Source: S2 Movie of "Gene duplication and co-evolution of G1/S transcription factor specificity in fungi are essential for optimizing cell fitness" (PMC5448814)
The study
In the budding yeast Saccharomyces cerevisiae, genes switched on at the G1-to-S transition are controlled by two complexes, SBF (DNA-binding subunit Swi4) and MBF (DNA-binding subunit Mbp1). The authors replace the DNA-binding domain of Swi4 or Mbp1 with the related domain from other fungi and test how the chimeric proteins work in S. cerevisiae.

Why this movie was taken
It is part of the description of growth and cell shape in strains with a chimeric Swi4. The strain lacks MBP1 (mbp1Δ) and carries YlResBD-Swi4AD: the DNA-binding domain of Res from Yarrowia lipolytica joined to the rest of S. cerevisiae Swi4. A companion movie shows the mbp1Δ strain. Cells are unsynchronized and held on concanavalin A-coated slides. The caption says confocal live cell imaging; the single panel is greyscale and no fluorescent marker is mentioned. One image every 2 min for 5 h (151 frames); a clock is printed at top left. Scale bar 10 µm.

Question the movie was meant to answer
How do cells of this strain grow and divide over 5 h, and what are their shape and arrangement?

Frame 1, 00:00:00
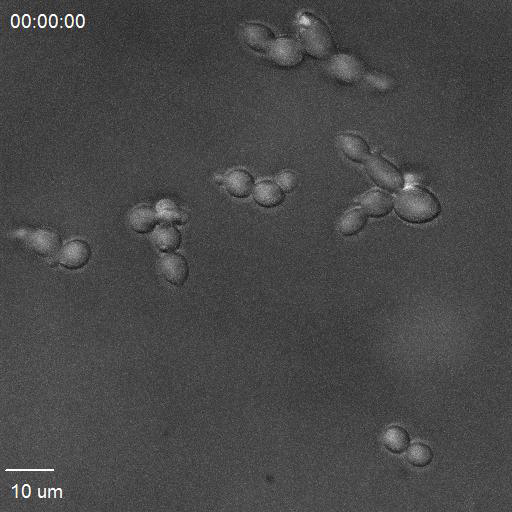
These budding yeast commit to division at Start, late in G1. In wild-type cells, Cln3-Cdk1 relieves Whi5 repression of SBF, and SBF and MBF then switch on about 200 genes. SBF targets include the G1 cyclins CLN1 and CLN2, which drive budding, and cell-wall genes; MBF targets lean toward DNA replication. A bud then grows by polarized secretion until mitosis, cytokinesis and septum digestion free the daughter. Here MBF's DNA-binding subunit is gone, and the remaining Swi4 reads DNA through the *Yarrowia* Res domain, so the movie tests whether this one hybrid factor can support repeated, well-shaped cycles.

The population is already proliferating out of synchrony: some cells carry small buds, such as the tiny one at the end of the central trio, while others have large buds or attached daughters. Most cells sit in groups of two to five or so, suggesting that they separate late or incompletely, although adhesion or settling together could look the same. Shape varies, from round cells 5–6 µm across to ellipsoidal and clearly elongated ones, plus one swollen cell nearly 10 µm long. Elongation could reflect prolonged apical bud growth, and large size a late Start, but unlabelled contrast shows neither directly. Groups and some oval cells about 8 µm long are also present at the start of the mbp1Δ companion, so neither feature alone points to the chimera.

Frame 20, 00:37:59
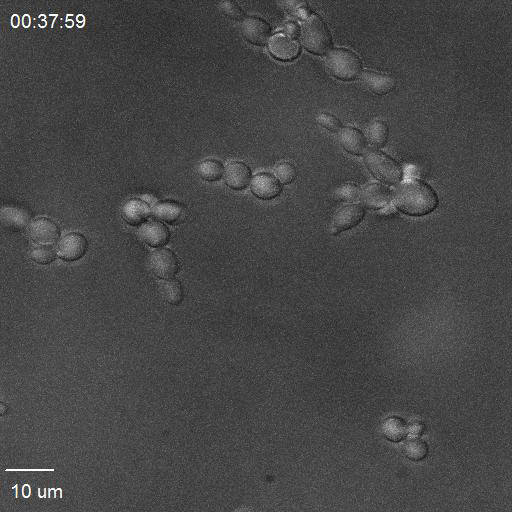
The hybrid-Swi4 cells are passing Start and driving buds out without visible arrest. The small bud at the end of the central trio expands from about 2 µm to about 5 µm, most of it in the first 25 min and then more slowly. New buds also emerge: one at the free pole of the lowest cell in the column, others at the free tip and base of the upper cell in the branched group, and one at the junction of the isolated pair. Budding implies that enough G1 cyclin activity is present to polarize Cdc42, actin and secretion, probably through the hybrid SBF, though the movie cannot show which genes are on.

The swollen cell itself seems to be among them. From about 00:20 a small projection grows out where its inner pole meets the lower arm, and by the end it lies beneath the neighbouring cell as a body several µm long. The swollen cell is probably its mother, because the projection continues from its outline, although the tight junction leaves the neighbour possible.

Bud shape is mixed: the central bud rounds up, while others stay elongated, consistent with a longer apical phase in some cells. Clusters grow by budding in place, and none comes apart, so chance settling is now a weaker explanation for their growth. Immobilization on concanavalin A could also hold separated cells together.

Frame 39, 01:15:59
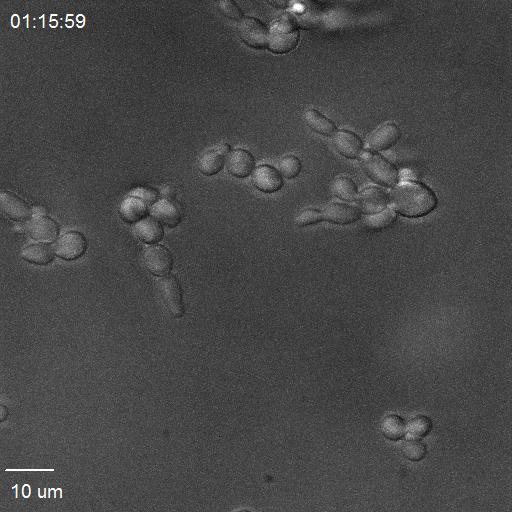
Several hybrid-Swi4 cells now keep bud growth focused at the tip. The lowest bud in the column lengthens from about 5 to nearly 9 µm while staying narrow and tapering toward its free end. In the branched group, the terminal bud reaches about 8 µm at little more than 3 µm wide. A nub on the lower arm becomes a slender 5 µm bud. This strengthens the case for prolonged apical growth: Clb-Cdk1 probably switches secretion to the whole bud surface late. One known route is a Swe1-dependent G2/M delay, during which polar growth continues and cells elongate (PMC2291192), but nothing here reports Swe1.

The body at the swollen cell's inner pole enlarges to about 6 µm, so this cell is probably in a budding cycle too. The isolated pair's bud instead rounds up at about 5 µm, so the polarity switch does not fail in every cell. The central terminal bud barely enlarges, while a new bud appears at the same end of that chain, beside the neck joining it to its mother.

Part of the top group swings out of focus between about 00:56 and 01:04, apparently as a linked chain, so its blur is not lysis. This favours physical attachment, but does not distinguish incomplete cytokinesis from undigested septa.

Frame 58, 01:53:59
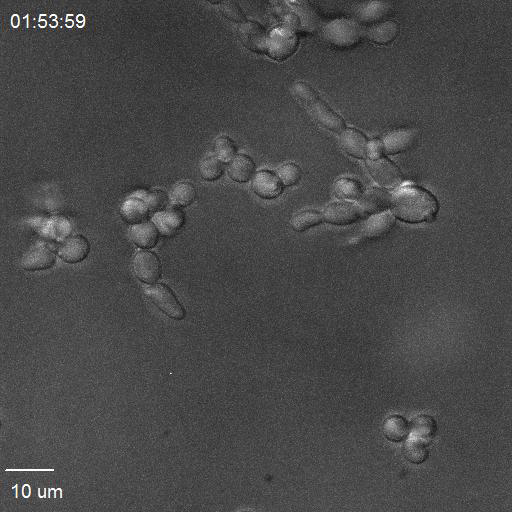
Hybrid-Swi4 cells are entering further cycles before separating. The long terminal cell of the branched group extends its free tip from about 01:28, and by the end a shallow constriction sets off a distal segment about 5 µm long. This is probably a new bud, so the daughter likely passed Start while still attached, though renewed tip growth of the same cell remains possible. Below it, the elongated cell at the swollen cell's inner pole now hangs from a visible neck on that cell, which makes it the swollen cell's daughter, and from about 01:35 it pushes out its own narrow projection. At about 01:52 a tiny nub appears at the swollen cell's opposite end, roughly 90 min after its first bud. Mother and attached daughter are therefore both starting again. Repeated budding from free poles builds branched chains resembling pseudohyphae.

Elsewhere, rounder buds enlarge to about 4–5 µm, at the end of the central chain and on top of the column, so elongation still varies between cells. The column's narrow lowest bud broadens modestly and tilts at its neck, suggesting that its switch to isotropic growth was delayed rather than lost. The tilt could follow cytokinesis, but a flexible neck would look similar.

The top chain returns to focus as intact cells, confirming that its blur was not lysis.

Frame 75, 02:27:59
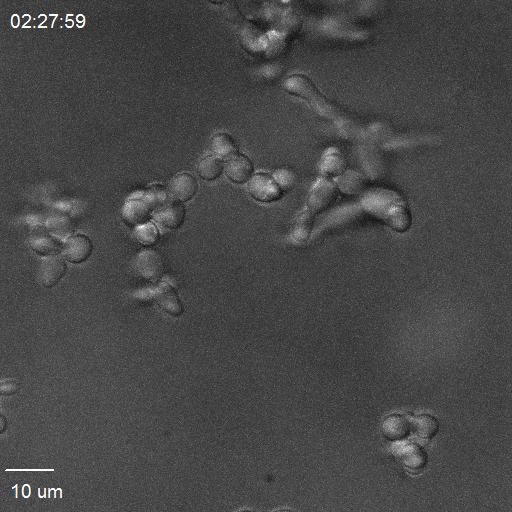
The swollen hybrid-Swi4 cell is going through a second budding cycle. The tiny nub already on its outer edge at 01:53 grows steadily into a bud about 4 µm wide, while its first daughter stays on the opposite pole and lengthens into a narrow two-segment arm. The mother thus repolarized about 90 min after its first bud emerged, so its large size does not mean that it was arrested in G1 here. This second bud is broad where the first was narrow, so apical growth varies even between successive buds of one mother.

Attached neighbours keep budding. From about 01:58 a slender projection grows sideways from the junction between the column's two lowest cells, reaching 6–7 µm, so new sites also form near an old neck rather than only at the far pole. In the branched group the lower and right-hand arms lengthen as narrow tips, while the upper arm's distal segment swells into a bulb. This suggests a late switch to isotropic growth, although tilt and defocus leave its neck unresolved.

The lower side branch pivots after about 02:15 with its cells still joined, consistent with persistent septa or incomplete cytokinesis. It swings away from the swollen cell and its daughter, which stay together, so whether that branch is still tethered there is uncertain.

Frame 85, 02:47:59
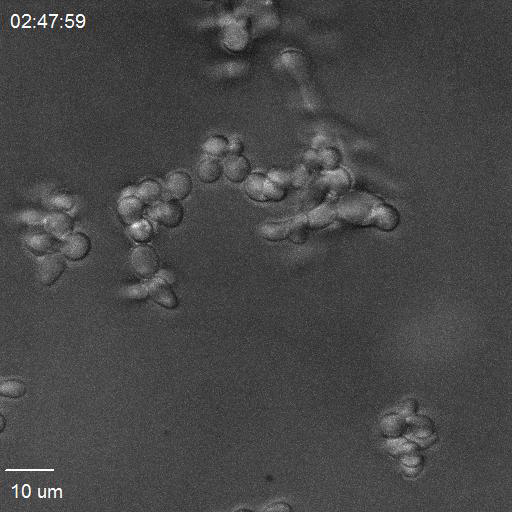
The hybrid-Swi4 cells keep starting new cycles, even in crowded, still-clustered groups. In the central chain, a nub appears beside its uppermost cell at about 02:31 and becomes a rounded bud roughly 3 µm wide. The former isolated pair, now a compact cluster, adds a similar bud on its outer edge. These short buds contrast with the branched group, where a narrow projection at the tip of the lower side branch becomes several micrometres long. Its rapid apparent lengthening probably combines polarized growth with swinging into focus, so I would not take a growth rate from it.

The swollen cell's second bud widens modestly to nearly 5 µm, showing continued secretion, and its first, elongated daughter comes into focus on the opposite pole across a clear neck. Around it the branched group folds and rolls, bringing several small round cells into view; some may be new buds, others previously hidden. Most arms pivot together, supporting persistent links at the necks, although the upper arm's base is now too defocused to confirm its attachment. The left cluster changes little.

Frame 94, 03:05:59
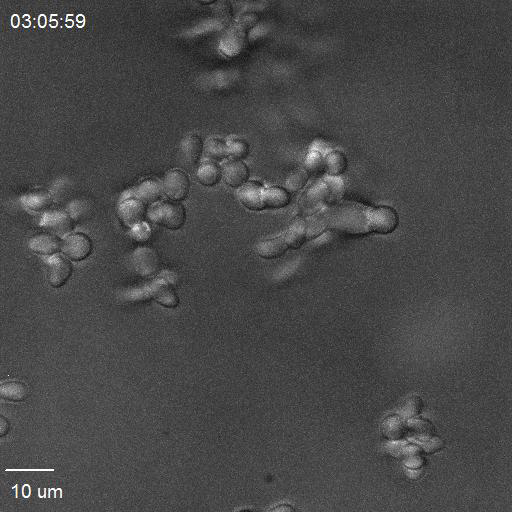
The hybrid-Swi4 cells mostly enlarge buds they had already started, so secretion and wall growth continue after budding. The swollen cell's bud rounds out to nearly 6 µm with its neck intact, the broad shape expected after a switch to isotropic growth. The bud on top of the central chain also becomes fuller. In the isolated cluster, an elongated cell extends slightly outward, so both growth patterns persist.

At about 03:06 an oval cell some 6–7 µm long appears beside the central chain within one 2-min interval. Budding is far too slow for that, so an existing cell has swung into focus or drifted in; whether it belongs to the chain is unclear.

The branched group keeps rolling: its lower arm pivots as a joined unit, exposing constrictions between segments, while the upper arm fades gradually out of focus, which suggests tilting rather than lysis. The left cluster also reorients without coming apart. Persistent links remain likely, but I see no clear cell separation or septum.

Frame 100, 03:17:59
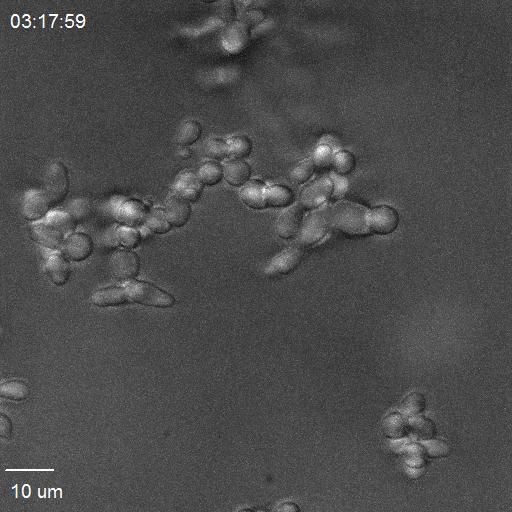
Most of this interval is movement of linked hybrid-Swi4 cells, not new growth, and it gives a clearer view of their architecture. As the column unfolds from about 03:10, its base comes into focus as two narrow cells, roughly 8 and 9 µm long, diverging from a junction beneath one round cell. They turn together, so the joints are probably persistent mother-daughter links, and repeated budding near an old neck would give this fork. Their shape supports prolonged apical growth earlier on; it was not gained in these minutes.

The column now touches both the left cluster and the central chain, so some apparent clustering is contact, not lineage. The oval cell beside the chain first moves toward the column, then away, revealing an attached bud about 2 µm wide. This suggests it is not firmly part of the chain, though a hidden tether is possible.

The branched group's lower arm folds, and the swollen cell's bud scarcely changes. In the isolated cluster one elongated cell reaches about 1 µm further out, by growth or tilt.

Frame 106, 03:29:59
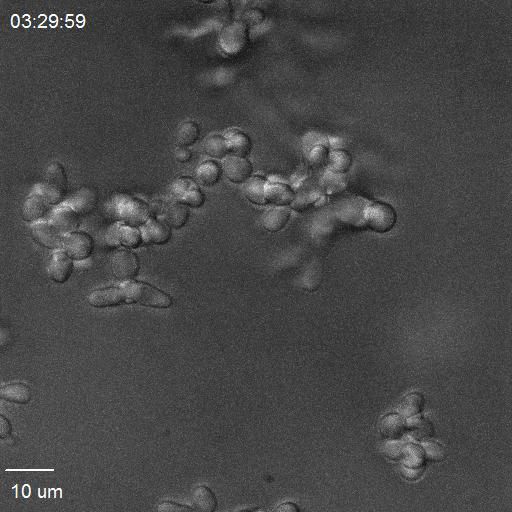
The loose oval cell beside the central chain is in its budding phase: its bud widens gradually from about 2 to about 3 µm, with the mother barely changing. Mother and bud hold their place together, so this is probably real secretion-driven growth, showing that the hybrid-Swi4 strain can also form a rounded bud outside the large clusters.

Most other change is mechanical. The branched group's lower arm swings until it shows two diverging tips at about 03:20–03:24, then sinks out of focus from 03:26. The fork fits two budding events near one end of an elongated cell, and its gradual fading as a unit suggests tilting, not lysis. One neighbouring cell stays sharp beneath the central chain's end pair, so it is probably not joined to that arm; contact between the groups now makes its lineage uncertain.

The swollen cell's bud stays near 6 µm and remains attached. The left and isolated clusters reorient without shedding cells, again consistent with persistent links.

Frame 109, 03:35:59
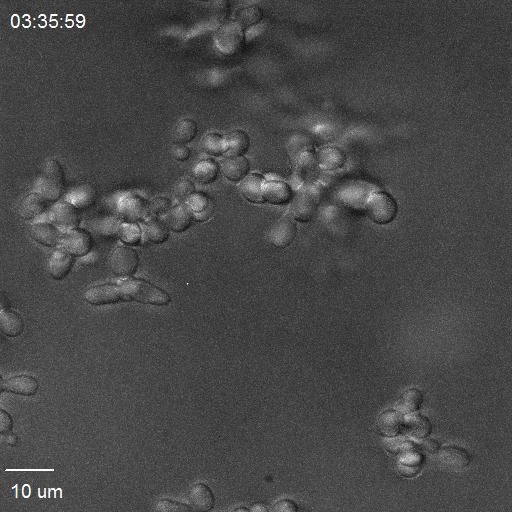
The hybrid-Swi4 clusters behave as hinged assemblies over these six minutes, too short for much bud growth. The branched group rolls abruptly between 03:29:59 and 03:31:59, then nearly holds its new pose. The cell beneath the central chain's end pair moves away from that pair with the roll and now tapers toward the branched group. This weakens my earlier view that it lay outside the group: it is probably linked there, although the neck itself is not clearly resolved.

In the isolated cluster, an elongated cell about 6–7 µm long swings outward between 03:33:59 and 03:35:59, with a small rounded body between it and its neighbours. Growth cannot be that fast, so tilt probably also contributed to its earlier apparent extension. The small body could be a bud or a short daughter. Such mobile joints fit cells held by narrow necks or undigested septa.

The swollen cell's large bud turns with it and stays attached; the loose oval cell's bud remains about 3 µm.

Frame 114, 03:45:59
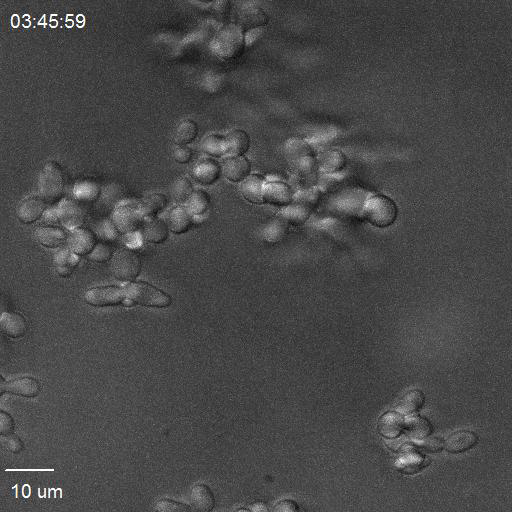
The hybrid-Swi4 cells are still starting buds while their clusters shift on flexible joints. At the fork of the column's two narrow cells, a nub little more than 1 µm wide becomes distinct opposite the round cell. The fork barely moves, so this is probably a new bud, again beside an old neck, although a small rotation could have exposed it. Next to the swinging left cluster, a cell at the field edge carries a bud that enlarges from about 2 to 3–4 µm; some of that may be tilt.

The tapered cell of the branched group now shows a narrow neck to the cell above it, clearest around 03:40–03:44, before the group rolls abruptly by 03:45:59. This strengthens the case that it belongs to that group. In the isolated cluster, the small rounded body comes into view as a segment about 4 µm long, end to end with the elongated cell, so it is probably a link in a chain. The swollen cell's bud stays attached and nearly unchanged.

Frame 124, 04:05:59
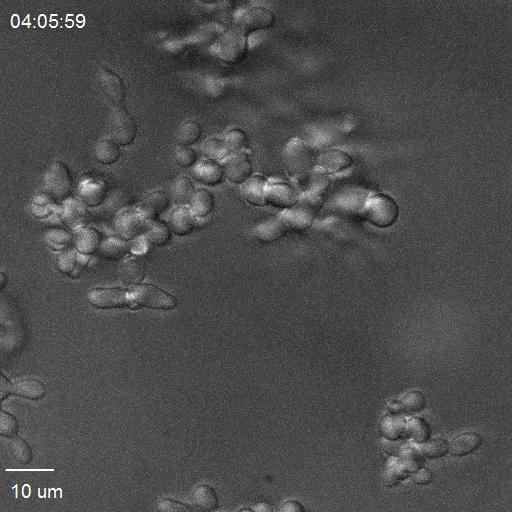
The hybrid-Swi4 strain keeps its cells joined even away from the crowded groups. Between 03:55:59 and 03:57:59 a three-cell chain appears above the left cluster, far too fast for growth, so it drifted in or settled. It consists of a tapered cell about 8 µm long, a broader one and a rounded one about 5 µm across, with visible constrictions between them. Arriving and holding together as a unit, it supports persistent mother-daughter links and shows narrow and rounded forms within one probable lineage.

Bud growth continues. The loose oval cell's bud widens from about 3 to about 4 µm, while the nub at the column's fork persists and enlarges slightly, strengthening the reading that it is a bud. The edge cell's bud beside the left field margin lengthens to 5–5.5 µm, gradually and with its mother hardly shifting, so most of this is probably real growth, and it stays narrower than it is long.

The isolated cluster turns, bringing small rounded bodies into view at both ends; these could be buds or previously hidden cells. The swollen cell's bud hardly changes and stays attached.

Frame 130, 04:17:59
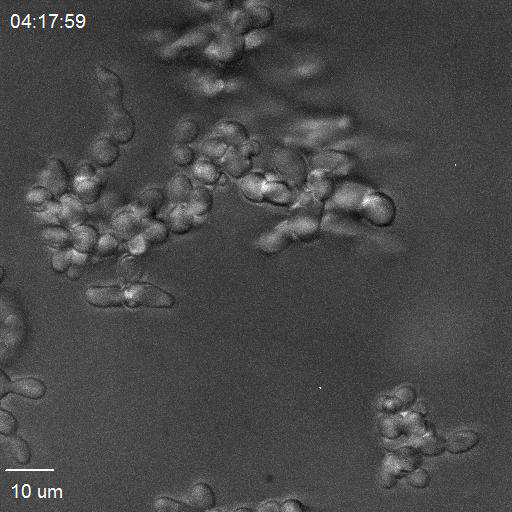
The hybrid-Swi4 cells are still passing Start late in the movie, again inside unseparated groups. The nub at the fork of the column's two narrow cells reaches about 2.5 µm and rounds up while the fork barely moves, so it is probably a bud, beside an old neck, though a slow-growing one. In the central cluster a nub under 2 µm appears from about 04:15 beside its lower bright cell, probably a new bud. A small projection on that cluster's right side becomes a rounded body about 3 µm wide, although the neighbouring cells turn at the same time, so some of its gain may be exposure.

These short, round buds contrast with the narrow cells they adjoin, so elongation is not fixed within a lineage.

The left cluster, the isolated cluster and the branched group mainly re-tilt, exposing previously hidden bodies; the cap on a left-cluster cell appears too quickly to be growth alone. The three-cell chain stays joined, and the swollen cell's bud is nearly unchanged.

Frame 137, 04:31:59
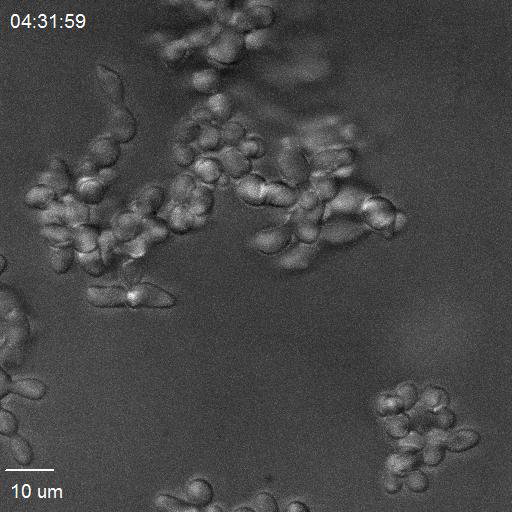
The hybrid-Swi4 clusters mostly refold on their joints here, exposing cells made in earlier cycles. The isolated cluster opens between 04:17:59 and 04:19:59 toward a loose ring of rounded cells with the elongated cell still on its side, nearly holds that pose, and shifts again in the last 2 min. The central cluster unfolds between 04:27:59 and 04:29:59, and the branched group's lower arm splays by 04:31:59. Such steps are far too fast for growth. That each group turns without visibly shedding cells fits persistent septa or narrow necks, and the many short, round cells exposed show that elongation is only part of the phenotype.

Two rounded cells come gradually into focus between the top group and the central cluster, so those groups may now touch; shared lineage is not shown. A small body beside the swollen cell's bud appears within 2 min and may be a previously hidden bud or an arm's tip.

The column's fork nub stays in place at about 2.5 µm without clear growth, so it may have paused. The small nub in the central cluster also persists without clear enlargement.

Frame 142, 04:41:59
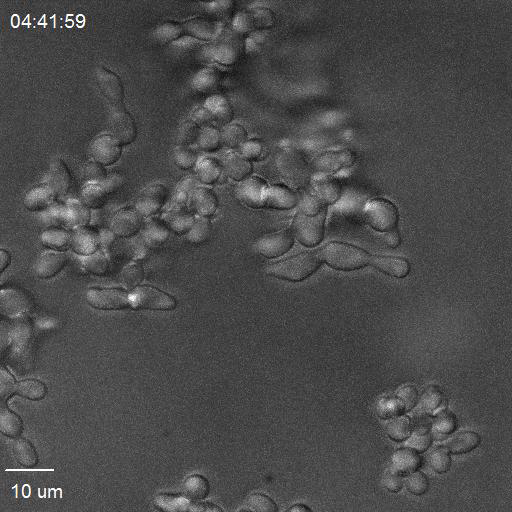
The hybrid-Swi4 branched group now shows most clearly how this strain builds filaments. Between 04:37:59 and 04:39:59 its lower arm swings flat into focus as three segments end to end: a tapered one about 11 µm long, a spindle-shaped one about 10 µm and a club-shaped one about 8 µm, joined by narrow necks. That is too fast for growth, so these shapes were made earlier. They fit repeated budding from the far pole without separation, with prolonged apical growth in each cycle. The last segment's slender base and wider tip suggest a late switch to isotropic growth. Whether septa have closed at the necks is not visible.

The outer small body beside the swollen cell's bud vanishes as the arm swings, so it was probably the arm's tip. Another, about 3 µm wide, stays on the bud's lower rim and may be a new bud, meaning this daughter passed Start while attached.

Elsewhere, clusters mainly re-tilt without clear separation.

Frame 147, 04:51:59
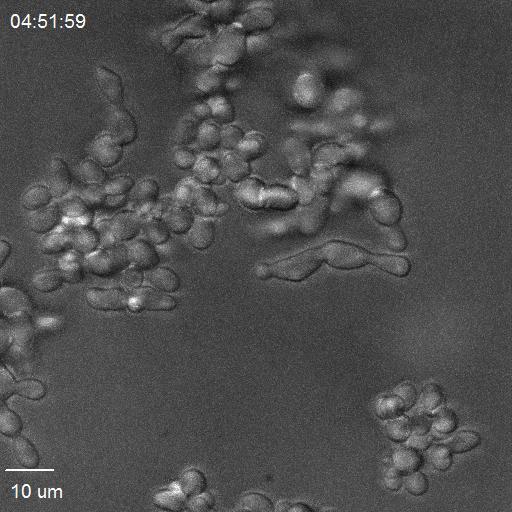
The hybrid-Swi4 filament appears to be starting another cycle. At the free pole of the lower arm's tapered cell, a knob emerges from about 04:45 and reaches roughly 2 µm while the rest of the arm hardly moves. It is probably a new bud opposite the old neck, the unipolar pattern that lengthens such chains, although a slight tilt could have exposed part of it. The small body on the swollen cell's bud also becomes fuller, now about 4–5 µm long. This makes budding by the still-attached daughter more likely, but the bud turns at the same time, so I cannot separate growth from exposure.

The branched group rolls between 04:49:59 and 04:51:59. Its central cells blur while the lower arm stays flat and sharp, so any link between them is flexible, hidden or already lost. Above them, a rounded cell comes gradually into focus, possibly from the faded upper arm. The left cluster swings its cells outward and around the column's fork without clear shedding, again fitting mobile necks. The isolated cluster is nearly unchanged.

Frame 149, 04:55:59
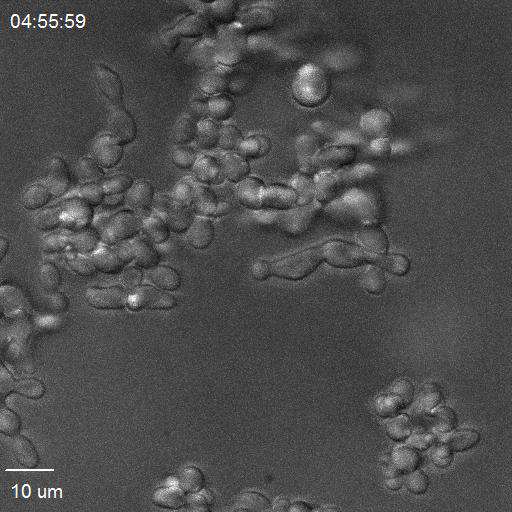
The hybrid-Swi4 filament is carrying on with its new cycle. The knob at the free pole of the lower arm's tapered cell rounds up to about 3 µm, with a clearer neck. The rest of the arm stays flat, so exposure by tilt now looks less likely and this is probably a real bud.

The rest of the branched group rolls again, in two steps. The swollen cell's bud swings down across the arm and carries the small body with it, which comes clear on the far side at about 5 µm wide. They keep their end-to-end order through the swing, so swollen cell, bud and small body are probably three linked generations. Most of the body's apparent gain is exposure. The arm hardly moves through this second roll, so it may have lost its link to the group, although a slack joint would look similar.

In the left cluster, a two-cell chain swings outward without shedding. The rounded cell above the branched group sharpens to 7–8 µm wide through focus, not growth.

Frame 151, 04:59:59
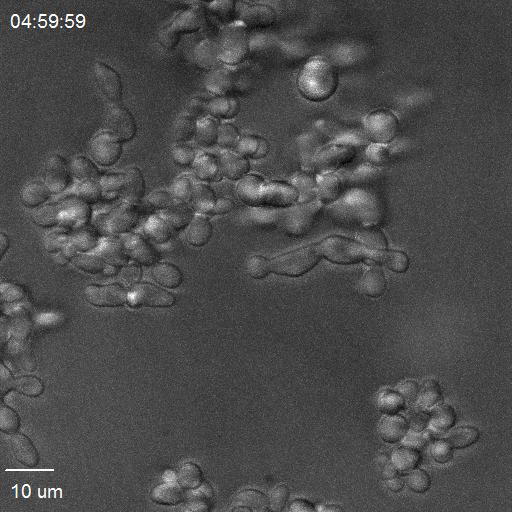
The hybrid-Swi4 filament ends the movie still in a budding phase. The knob at the free pole of the lower arm's tapered cell rounds out from about 3 to about 4 µm while its neck stays narrow and the arm barely shifts, so continued secretion into a true bud is now the best reading. The small body below the swollen cell's bud keeps its position and size.

The left cluster refolds again, mainly after 04:57:59. Beside it, a two-cell chain disappears from view stepwise toward the group at the field edge, so it may belong there; folding is likelier than loss. The rounded cell above the branched group drifts about 1.5 µm without that group, weakening the idea that it came from the upper arm.

Over five hours this strain keeps passing Start and budding, but in variably elongated cells that form branched, persistent clusters. The mbp1Δ companion also ends in large persistent clusters, but of mostly round or oval cells without such filaments. Elongation, rather than clustering, is therefore the trait more likely to come from the Res-domain hybrid, with only one field per strain to judge by.

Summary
At Start, G1 cyclin expression normally lets a yeast cell bud. Secretion first extends the bud tip, then spreads over the whole bud, and septum digestion finally frees the daughter. Here MBF's DNA-binding subunit is absent and Swi4 reads DNA through the *Yarrowia* Res domain, yet cells cycled for the full 5 h. Buds were growing from the start. Bud growth stayed narrow and tip-focused in some cells by 01:16, while others rounded up. The swollen cell put out a bud at its inner pole from about 00:20, which became an elongated daughter that stayed attached, and a second at its opposite pole at about 01:52, which was 4 µm wide by 02:28 and near 6 µm by 03:06. From about 01:28, attached daughters probably rebudded. New buds arose at free poles and beside old necks, building branched clusters. After about 02:15, clusters repeatedly folded and rolled, mostly as linked units; these sudden shifts were movement, not growth. By 04:40 a three-segment filament lay flat, and a bud probably grew at its free pole from 04:45 to the end.

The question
The movie answers partly. Cells of this strain bud repeatedly and asynchronously, with no general arrest. The isolated pair (00:00:00) becomes roughly a dozen visible bodies, including buds, by 04:59:59, or about two and a half doublings; hidden cells make this approximate. Shape is mixed: mostly round or oval cells in the isolated cluster, but narrow cells in the column's fork (03:35:59) and the filament (04:59:59). Cells remain in branched clusters and chains, with no unambiguous separation. The mbp1Δ companion also shows some large oval cells and grows into big persistent clusters, but its cells stay mostly round or oval and form no comparable narrow chains. Elongation and branching into filaments are thus the traits best linked to the chimera; clustering is shared. This rests on one field per strain. Division itself is unproven, because nuclei and septa are unlabelled, and crowding and defocus limit lineage tracing.

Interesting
1. Elongation varies within one genotype, and round buds arise beside narrow cells. Hybrid-SBF output may fluctuate, or Swe1 may delay Clb-Cdk1 in some cells; polar growth is known to continue during such a delay (PMC2291192). The variability is clear, its cause speculative. Test: image CLN2 and Clb2 reporters with a septin marker, with and without SWE1.

2. Linked cells swing on flexible joints while rebudding, suggesting undigested septa or late cytokinesis. Because mbp1Δ cells cluster too, the cause may be the mbp1Δ deletion or the strain background, for example active Amn1, which lowers Ace2 and septum hydrolysis (PMC6181423), rather than the hybrid. I am fairly confident of persistent links, but not of the mechanism. Test: compare with the MBP1 parent, check its AMN1 allele, follow Myo1-GFP and a membrane marker, stain septa with calcofluor, and try sonication or wall digestion.

3. The swollen cell budded twice, about 90 min apart and at opposite poles: the first bud became long and narrow, the second broad and round. Its attached first daughter started its own projection before the mother's second bud was visible. So the length of the apical phase seems to vary from cycle to cycle in one mother, and large size did not prevent budding. The two emergence times are well supported, although the first bud's neck is resolved only later, and it is one cell. Test: time septin-ring and Clb2 dynamics over successive cycles of single mothers, alongside mbp1Δ.

